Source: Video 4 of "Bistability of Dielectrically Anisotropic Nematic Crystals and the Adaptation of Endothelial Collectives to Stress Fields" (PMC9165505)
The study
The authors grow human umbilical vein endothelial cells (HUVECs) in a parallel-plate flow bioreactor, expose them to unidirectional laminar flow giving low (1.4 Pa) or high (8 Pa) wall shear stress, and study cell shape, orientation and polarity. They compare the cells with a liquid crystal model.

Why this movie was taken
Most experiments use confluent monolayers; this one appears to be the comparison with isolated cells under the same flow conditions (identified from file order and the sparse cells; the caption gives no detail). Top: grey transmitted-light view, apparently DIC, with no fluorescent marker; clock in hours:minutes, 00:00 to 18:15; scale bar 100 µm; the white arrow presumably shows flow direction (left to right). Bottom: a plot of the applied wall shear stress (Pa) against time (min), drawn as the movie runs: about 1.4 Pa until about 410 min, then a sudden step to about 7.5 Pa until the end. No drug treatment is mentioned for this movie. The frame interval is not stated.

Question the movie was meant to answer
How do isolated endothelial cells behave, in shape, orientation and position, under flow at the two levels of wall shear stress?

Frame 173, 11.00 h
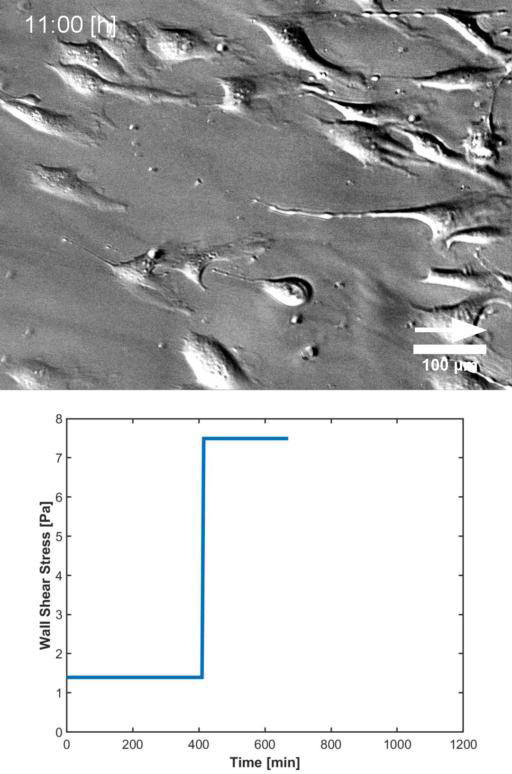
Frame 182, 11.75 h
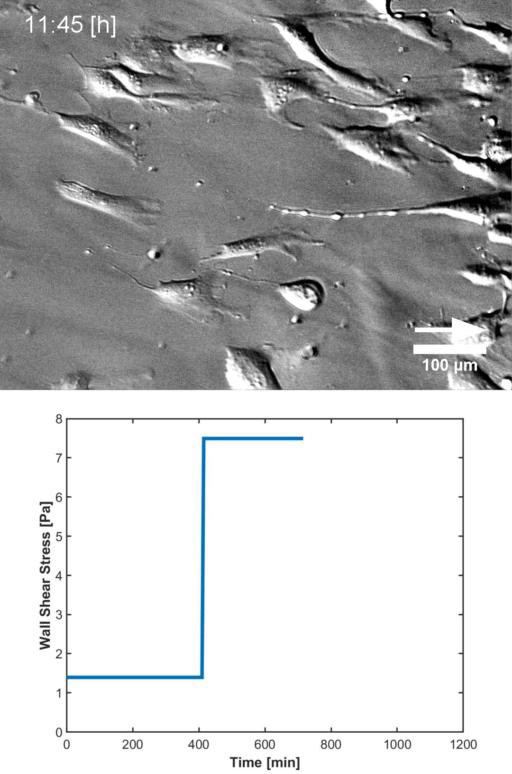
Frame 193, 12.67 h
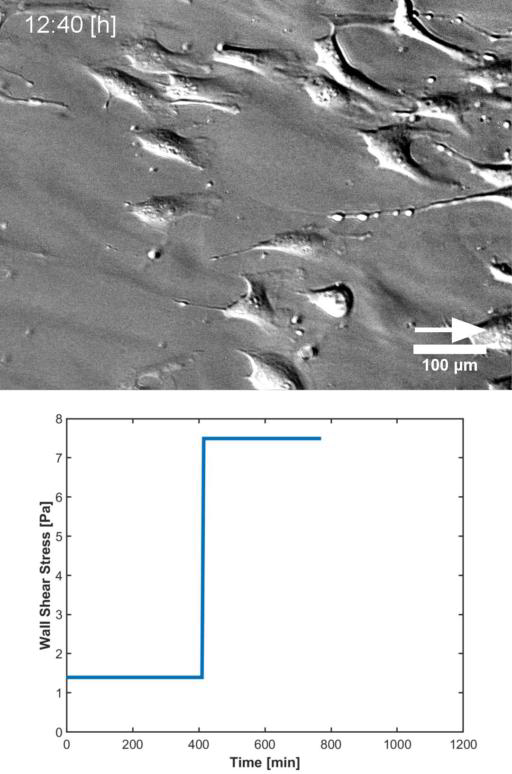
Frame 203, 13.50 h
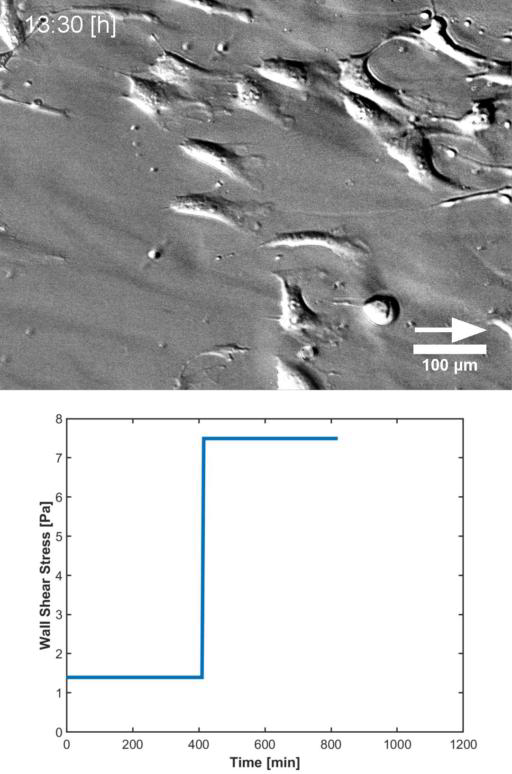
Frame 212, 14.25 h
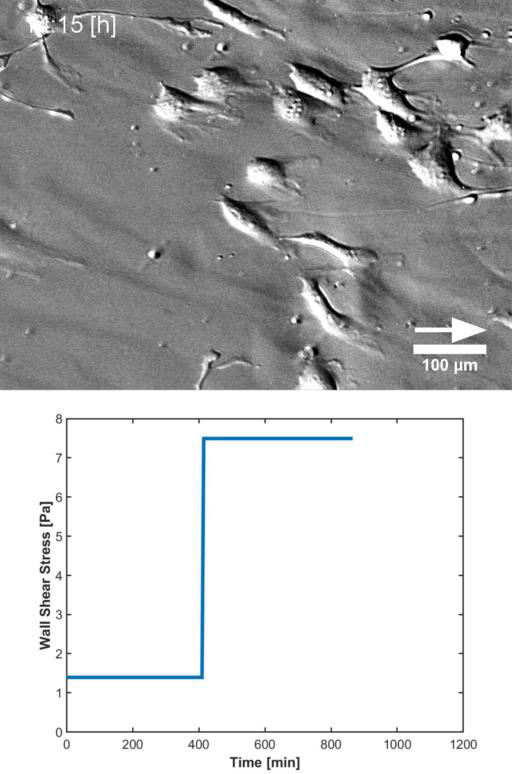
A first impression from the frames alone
Stretched tail breaks into beads that become fewer and larger before it recoils. Seen: at 11.0 h the tail is a nearly smooth thread. By about 11.4-11.9 h it carries a row of small swellings, and by 12.5-13.0 h fewer, larger swellings crowd near the tip before the tail recoils. Other tails end in a bright terminal bulb. Known: membrane tubes under raised tension, or with weakened cytoskeleton, undergo pearling, and pearls can coarsen. Inference: drag and body migration may raise tension in a tail whose cytoskeleton is thinning. The spacing and coarsening could then report tail tension inside a cell without a probe.

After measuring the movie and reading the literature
Cell tails bead up, then beads merge
In one movie of isolated blood-vessel cells under strong flow, two trailing tails turned into strings of beads; in the one that could be followed, neighbouring beads merged where the far part of the tail shortened, and the far end then appeared folded over downstream.

The mechanism cannot be tested here: there is no membrane or cytoskeletal marker, thread radius is unresolved, frames are 5 min apart, and no comparable tails exist at low shear. What follows is what was seen.

After the step to about 7.5 Pa isolated HUVECs move downstream, and two tails in this one movie become strings of beads: the central one and one at the top edge. Continuous kymograph tracks and debris fixed to within a pixel exclude drift or display artefact. Only the central tail could be followed through merging.

Its beads start earlier than described: a swelling is trackable from 09:55, and about six peaks exist at 11:00. Five beads first appear near the departing body, but one appears at the far tip, so birth is not confined to the body side. At least four joinings reduce about eight beads to four. Loss is uneven along the tail. From frame 175 to 195 a distal gap falls from 40 to 11 µm while a proximal gap of similar initial length stays at 41-48 µm. Against a simple picture, a gap still farther out widened slightly before frame 182. Middle beads are nearly still until frame 179, then slide downstream; that an anchorage gave way is inference.

The end is not a visible recoil. Between frames 197 and 198 the beaded end vanishes upstream and a beaded arm appears downstream of a pivot bead, then lengthens. Folding over by flow is the simplest reading, seen once, with bead identity across the step inferred.

In the top tail the two most distal beads join, but the others stay separate for hours until a passing cell hides them. It repeats the beading but does not confirm the pattern of merging. The five other movies contain no isolated cells with tails, and the low-shear phase has no beads but hardly any tails.

Pearling of a thinned tail is the most likely cause, at about 55%; cytoplasm trapped between residual adhesions is a serious rival. The proposed tension gauge is unsupported, because merging goes with local shortening, though tension was not measured.

The source paper cites this video only to say that isolated cells lack the monolayer response; Figure 1 and the supplement text do not show the beads. Figures 2-5 were not opened. Moving, coalescing swellings on retraction fibres are already published (PMC9950420). What is left is a new setting and one tail's spatial pattern: a new case of a known kind, of modest interest.

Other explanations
1. Cytoplasm trapped between residual adhesions, or uneven thinning, without an instability (about 30%). For: middle beads nearly fixed for 8 frames, irregular spacing of about 18-45 µm. Against: beads later slide and merge.
2. Active or degenerative retraction, or early death (about 10%). For: some cells in the late movie round up or shrink. Against: body still spread and moving when beading starts; later fate is out of frame, so untested.
3. Transported organelles (about 3%). For: unequal speeds. Against: order kept, nearly all motion downstream, many µm wide.
4. Migrasomes (about 1-2%). For: swellings on a trailing fibre. Against: beads travel with the tail; the faint trace left in frames 198-206 carries none visible at this resolution.
5. Drift or display artefact (under 1%): excluded by fixed debris and no repeated frames.

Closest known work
Nearest opened: PMC9950420. Small puncta on retraction fibres of migrating cells move along the fibre and coalesce into swellings; abrupt tension rise pearls pulled membrane tubes, and those swellings can move. Same: moving, coalescing swellings on a trailing fibre. Differs: fibres left behind the cell, smaller swellings, no flow. Left as new: the setting (attached HUVEC tails under 7.5 Pa flow) and, in 1 tail, merging confined to the shortening distal part.
PMC11900186 (opened): hypotonic tension rise makes bulges, mainly at fibre branches; it cites Bar-Ziv 1999 on pearling in cells and Pullarkat 2006 on axons (neither opened). Differs: osmotic cause, junctions.
PMC8785443 (opened): fluid puffing beads axons in seconds, partly reversibly; 50% strain is needed if stretched. Differs: neurons, fast, no merging found in passages read. It also warns that fluid force can bead a process by compression rather than stretch.
PMC12226421 (search opening only): HUVECs release migrasomes.
Searches for beaded endothelial tails under flow found no match; only openly licensed papers were searched.

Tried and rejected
Even coarsening along the tail: rejected in the central tail. Elastic recoil: not supported for frames 197-203; the end reappears downstream and lengthens. Bead growth by width: no clear rise. A strict rule that beads form only by the body: rejected, one forms at the tip. Steady shortening of the whole distal part: rejected before frame 182, as gap 279-300 widens. Low-shear control: thin processes in frames 82-122 show no bead rows but are not comparable tails. Pearling wavelength test not possible: thread radius unresolved.

